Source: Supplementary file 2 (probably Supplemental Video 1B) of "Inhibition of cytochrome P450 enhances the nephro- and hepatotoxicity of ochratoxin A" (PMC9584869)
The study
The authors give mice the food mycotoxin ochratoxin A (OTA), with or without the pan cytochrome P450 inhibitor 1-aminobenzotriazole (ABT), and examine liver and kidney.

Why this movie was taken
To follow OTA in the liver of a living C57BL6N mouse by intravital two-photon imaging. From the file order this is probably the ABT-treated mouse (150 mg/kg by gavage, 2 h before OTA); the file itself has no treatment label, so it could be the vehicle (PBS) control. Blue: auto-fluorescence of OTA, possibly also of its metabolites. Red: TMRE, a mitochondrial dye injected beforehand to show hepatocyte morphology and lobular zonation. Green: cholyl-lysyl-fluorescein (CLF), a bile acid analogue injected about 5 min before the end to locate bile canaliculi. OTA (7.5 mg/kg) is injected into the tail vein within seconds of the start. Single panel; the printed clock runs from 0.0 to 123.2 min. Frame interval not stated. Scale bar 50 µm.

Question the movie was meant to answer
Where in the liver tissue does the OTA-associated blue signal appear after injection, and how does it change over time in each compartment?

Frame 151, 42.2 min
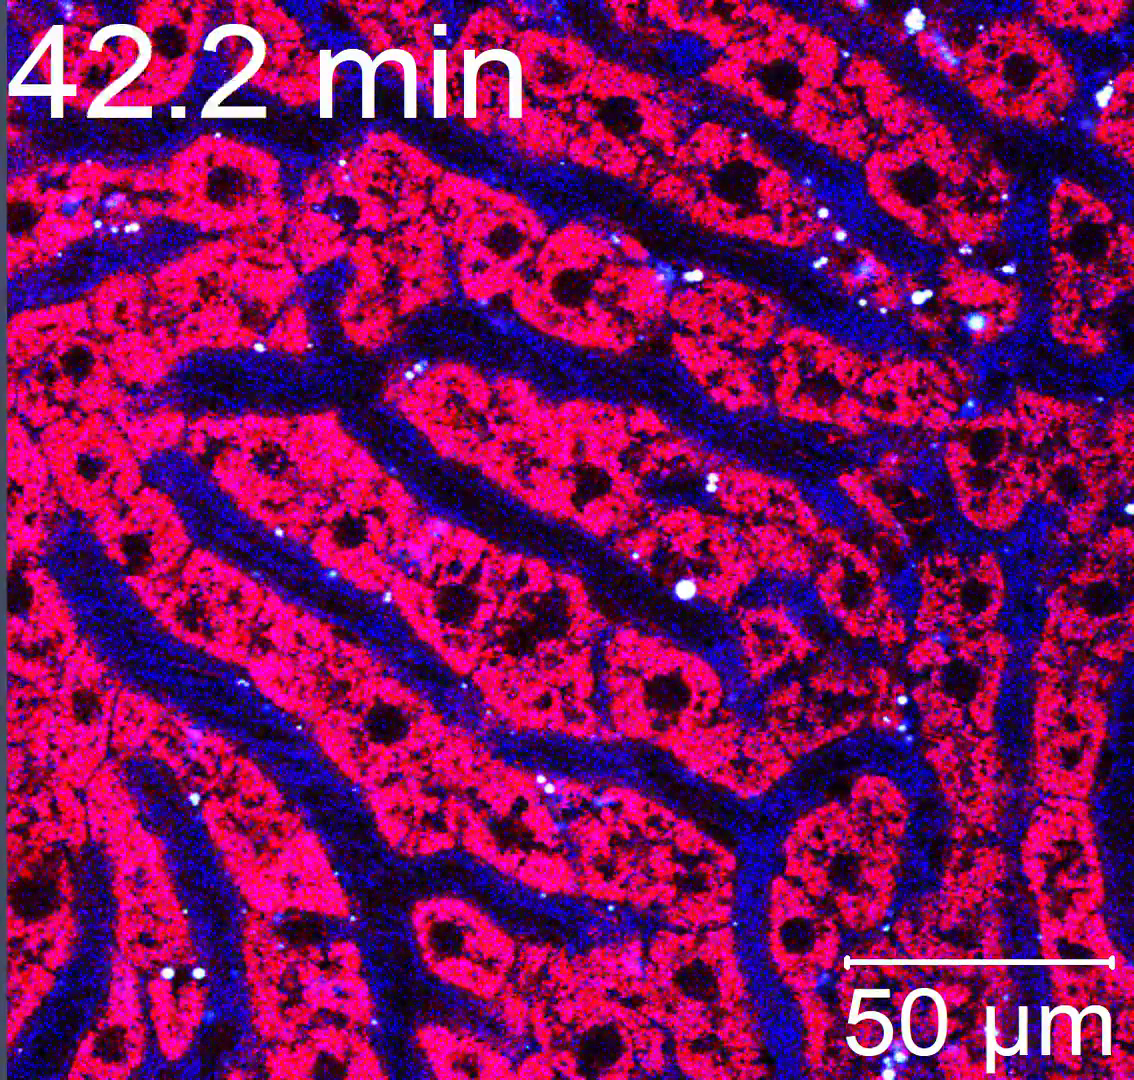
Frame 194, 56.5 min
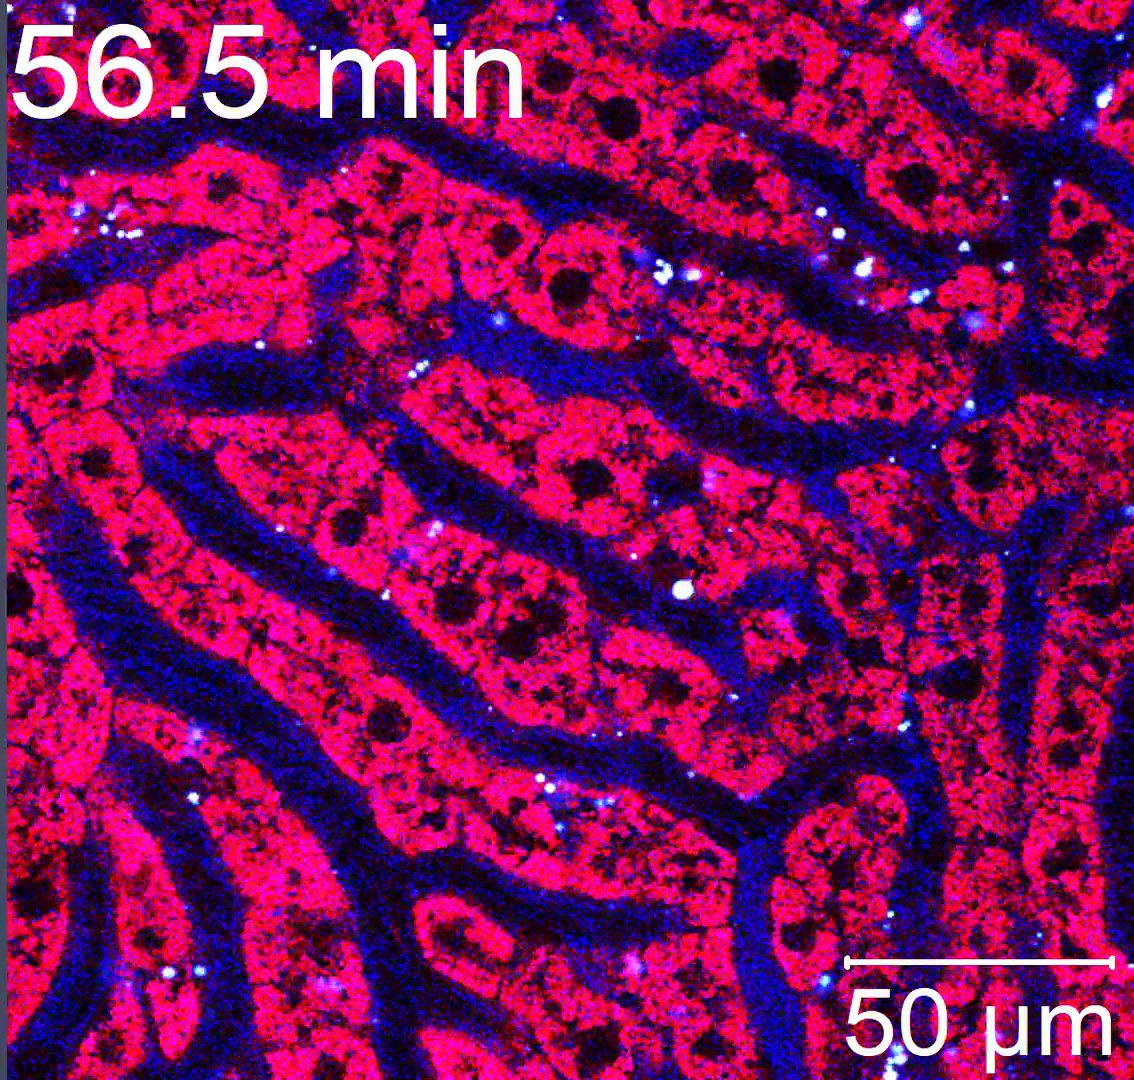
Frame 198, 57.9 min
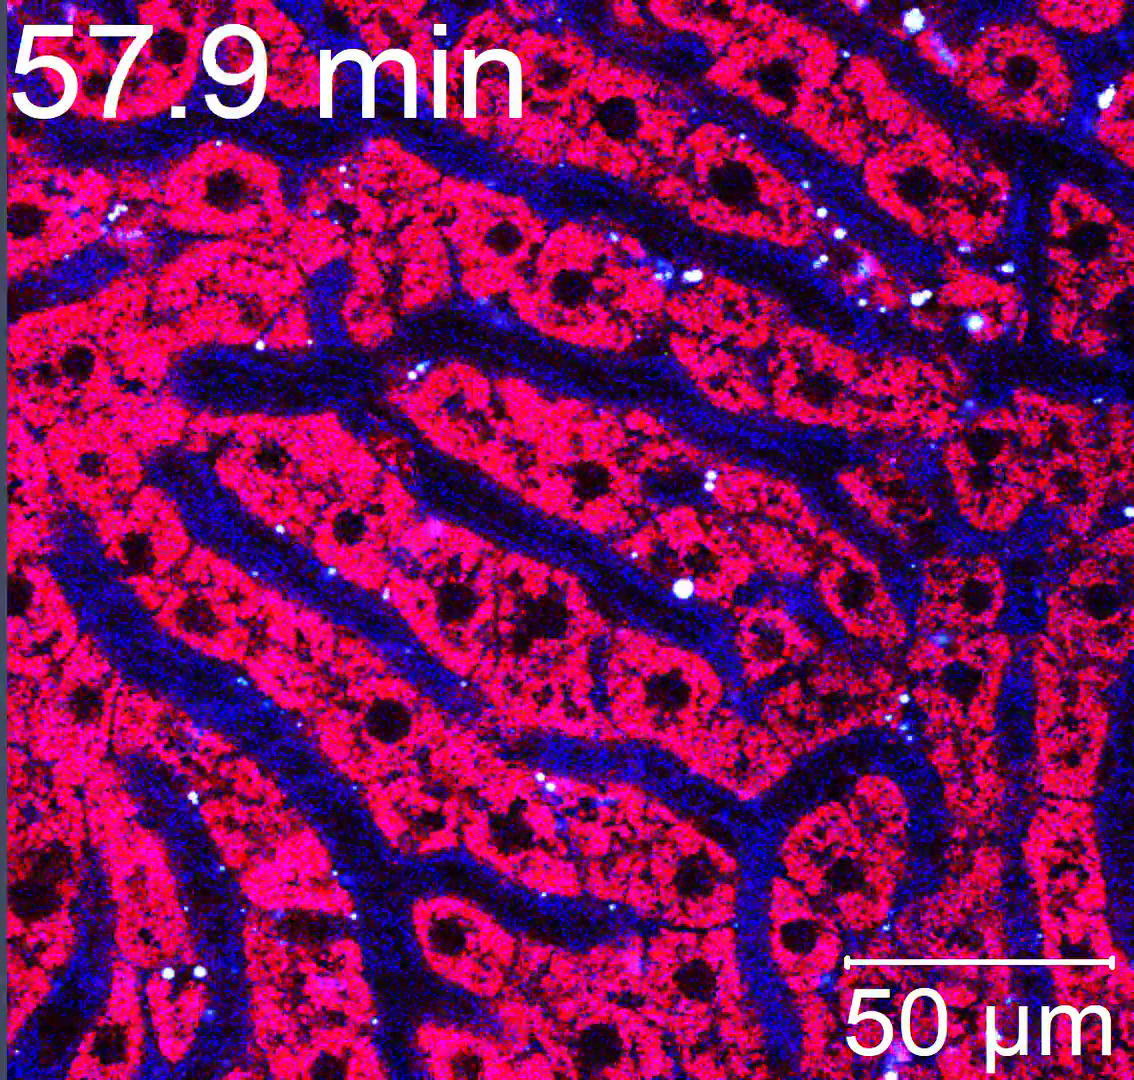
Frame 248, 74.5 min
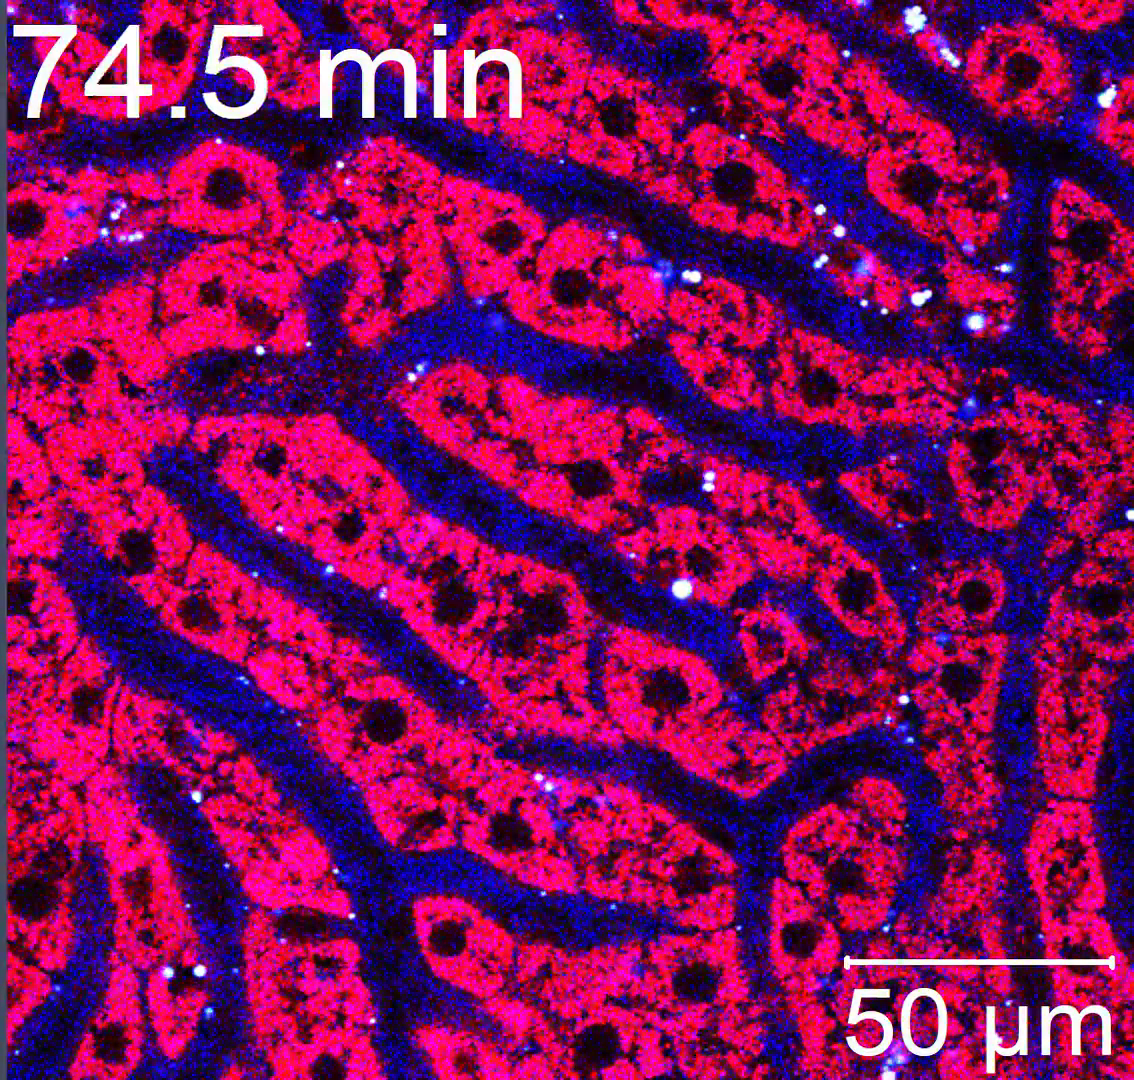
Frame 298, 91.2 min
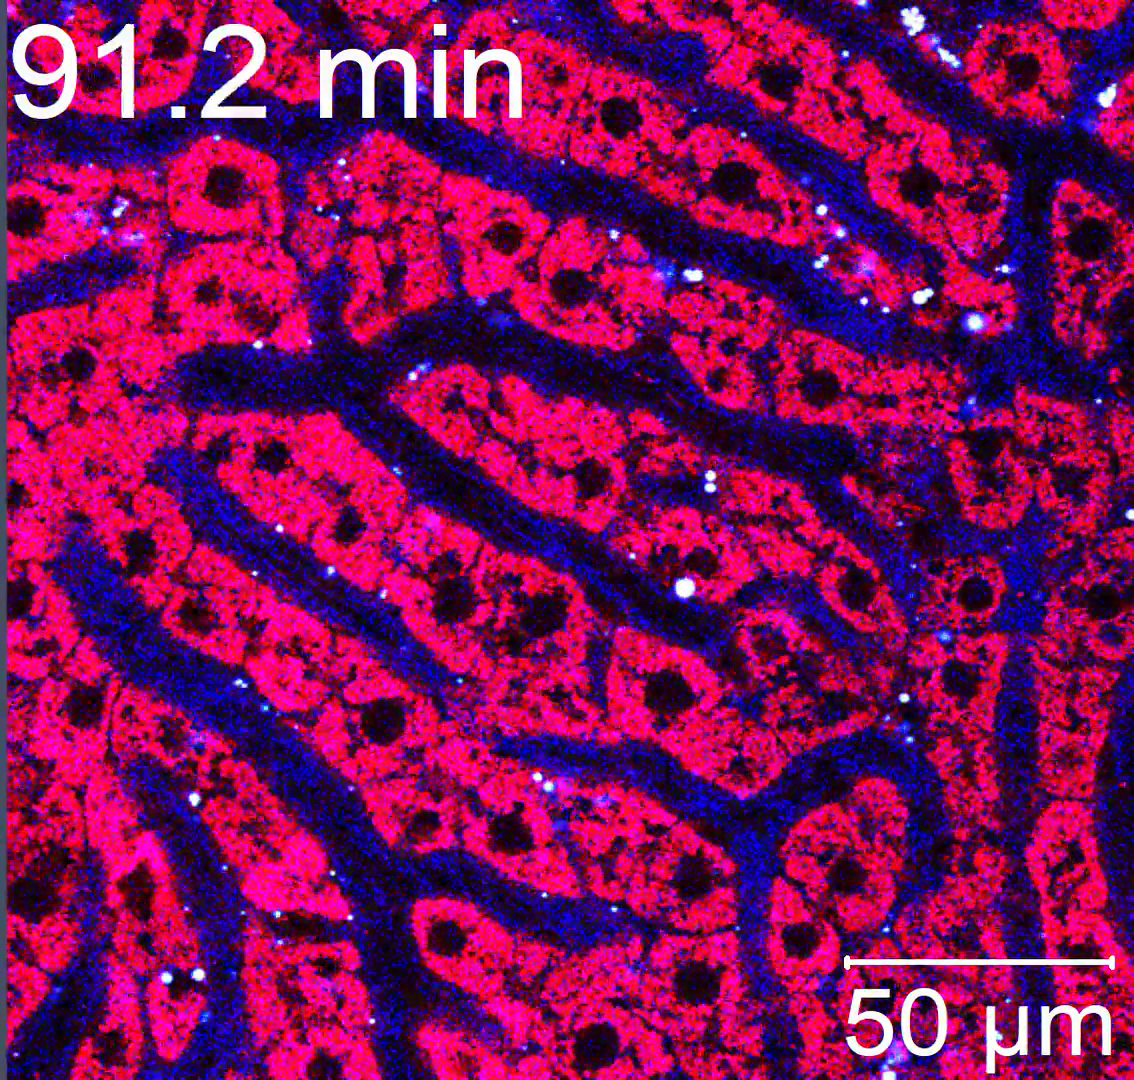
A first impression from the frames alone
A TMRE-positive cell crawls along a perfused sinusoid, reverses and returns past its starting point. Frames: a grainy TMRE-positive body, about 7 µm across, sits just below the junction at 57.9 min. It is farther along the branch at 59.5 min and back nearer the junction at 63.2 min. The closer series in the notes gives about 15 µm out and about 24 µm back, at about 5-6 µm/min. Neighbouring nuclei and wall puncta stay in place. Established: a loose cell in sinusoidal flow would go one way and be gone within a scan, and patrolling lymphocytes are known to crawl in sinusoids. Inference: this is an adherent leukocyte with polarised mitochondria, made visible by a dye meant for hepatocytes. Nothing in the background predicts it, and any link to OTA is unknown.

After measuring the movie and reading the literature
A white-blood-like cell crawls, turns back in liver capillary
In a living mouse liver, a small round cell lit by a mitochondrial dye crept along a blood capillary, turned round and crept back past where it was first noted, as patrolling white blood cells are known to do; one clear similar reversal was seen in the vehicle-control mouse.

What cannot be tested comes first: there is no cell marker, z-stack, flow measurement or mouse without OTA, so identity and cause are inferred.

What is seen is clear. A round, granular, TMRE-stained body creeps down one arm of a sinusoidal junction, turns and creeps back. The kymograph is an unbroken V: 13 µm along the branch at frame 196, 29 µm at 206, 5 µm at 218, then a pause to 223. Straight-line, it goes 13.7 µm out from frame 198 and 23.7 µm back, at 5.6 µm/min on average. Registration is stable and no frames are duplicated. The outward leg really begins near the junction around frame 190; a similar body crossed there at 178-188, but several bodies meet and identity is unknown. After 223 the track is lost.

The pixels are redder when the body is present, and less blue in 22 of 23 frames, as expected of a solid cell displacing OTA-labelled plasma, although a cruder blue search missed this deficit. A 7-9 µm body moving both ways along one vessel at micrometres per minute is best read as a crawling leukocyte. A swap of cells at the turn is unlikely because steps are small and size steady. Oscillating flow is unlikely but not excluded.

Fig. 7 identifies this as the ABT mouse. The vehicle mouse has one clear reversal, frames 226-255, and one less secure; the main movie has one further probable case. So clear reversals are one in each of two mice. ABT is not required; OTA, surgery and laser are untested.

The source passages and figures read show immune cells only in fixed tissue at 24 h. The behaviour is known: liver NKT cells crawl without directional bias and can make U-turns, and CD8 T cells patrol at about 3-9 µm/min. New is only the accidental TMRE label and the toxin setting.

A side lead: red excess was found in 0 of 5 early hand-picked crawlers and 8 of 12 late ones. Four late ones were dark, the choice of tracks favoured the pattern, and automatic counts gave no late rise in the control. Time since dye injection could explain it. It is a lead only.

Verdict: the observation is right; the leukocyte reading is likely but unproven; a further instance of known sinusoidal patrolling.

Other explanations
1. Passive body moved by oscillating or stagnant flow: about 6%. Against: isolated bright streaks at f200 and f203 suggest fast traffic in the same branch. Flow itself was not measured, so this stays open.
2. Different cells entering and leaving the plane: about 5%. Steps are at most 3.5 µm per 20 s with one body of near-constant area through the turn. A swap before f195 or after f223 at the crowded junction is possible. No z-stack.
3. Stationary Kupffer cell extending processes: about 3%. The whole body moves over 20 µm and leaves empty lumen.
4. Drift, focus or splicing: about 1%. Registration is near zero here and no duplicates. Focus changes occur elsewhere as horizontal bands.
5. As a cause of the behaviour: ABT is not required (1 clear case in vehicle). OTA, surgery and laser exposure are untested, since both mice had all three.

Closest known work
Nearest: PMC7527534 (opened at passages), review of live imaging of liver immunity: hepatic iNKT cells crawl slowly along sinusoids without directional bias, and make U-turns near focal burns; CD8 resident-memory cells also crawl. Same: organ, crawling, lack of fixed direction, turning back. Left as new: only that such a cell is visible through TMRE in an OTA-imaging movie, with no burn.
PMC3743839 (opened): CD8 T cells in mouse sinusoids at 2.69 µm/min naive, 5.74-9.26 immunised. Same speed range; differs in label and malaria vaccination.
PMC8166722, PMC9525345 (opened at keyword passages): same group's OTA/TMRE imaging; the passages returned do not report crawling leukocytes; their videos were not seen.
PMC1073691 (Geissmann 2005, NKT patrolling): tried, not available; known here only through a check.
PMC8485030, PMC10945343, PMC6513871: abstract openings only; crawling monocytes, CX3CR1+ cells, eosinophils.

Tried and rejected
Automatic counting of red bodies was dominated by focus shifts and mask edges: no count trend is claimed, and it does not support a late rise (control counts fall with time, 24 to 4 per frame; main 8, falling to 3, then 13). Nearest-neighbour linking failed its positive control: it listed the known V as f199-212 with only 9 µm maximum displacement. It is not used. Kymographs recovered the known track and were used instead. The blue-minimum search missed the target cell's blue deficit (-1), while the same-pixel test found it. One hand-drawn kymograph in a check was badly placed and ignored. Assigning flow direction from TMRE zonation was dropped as unproven.

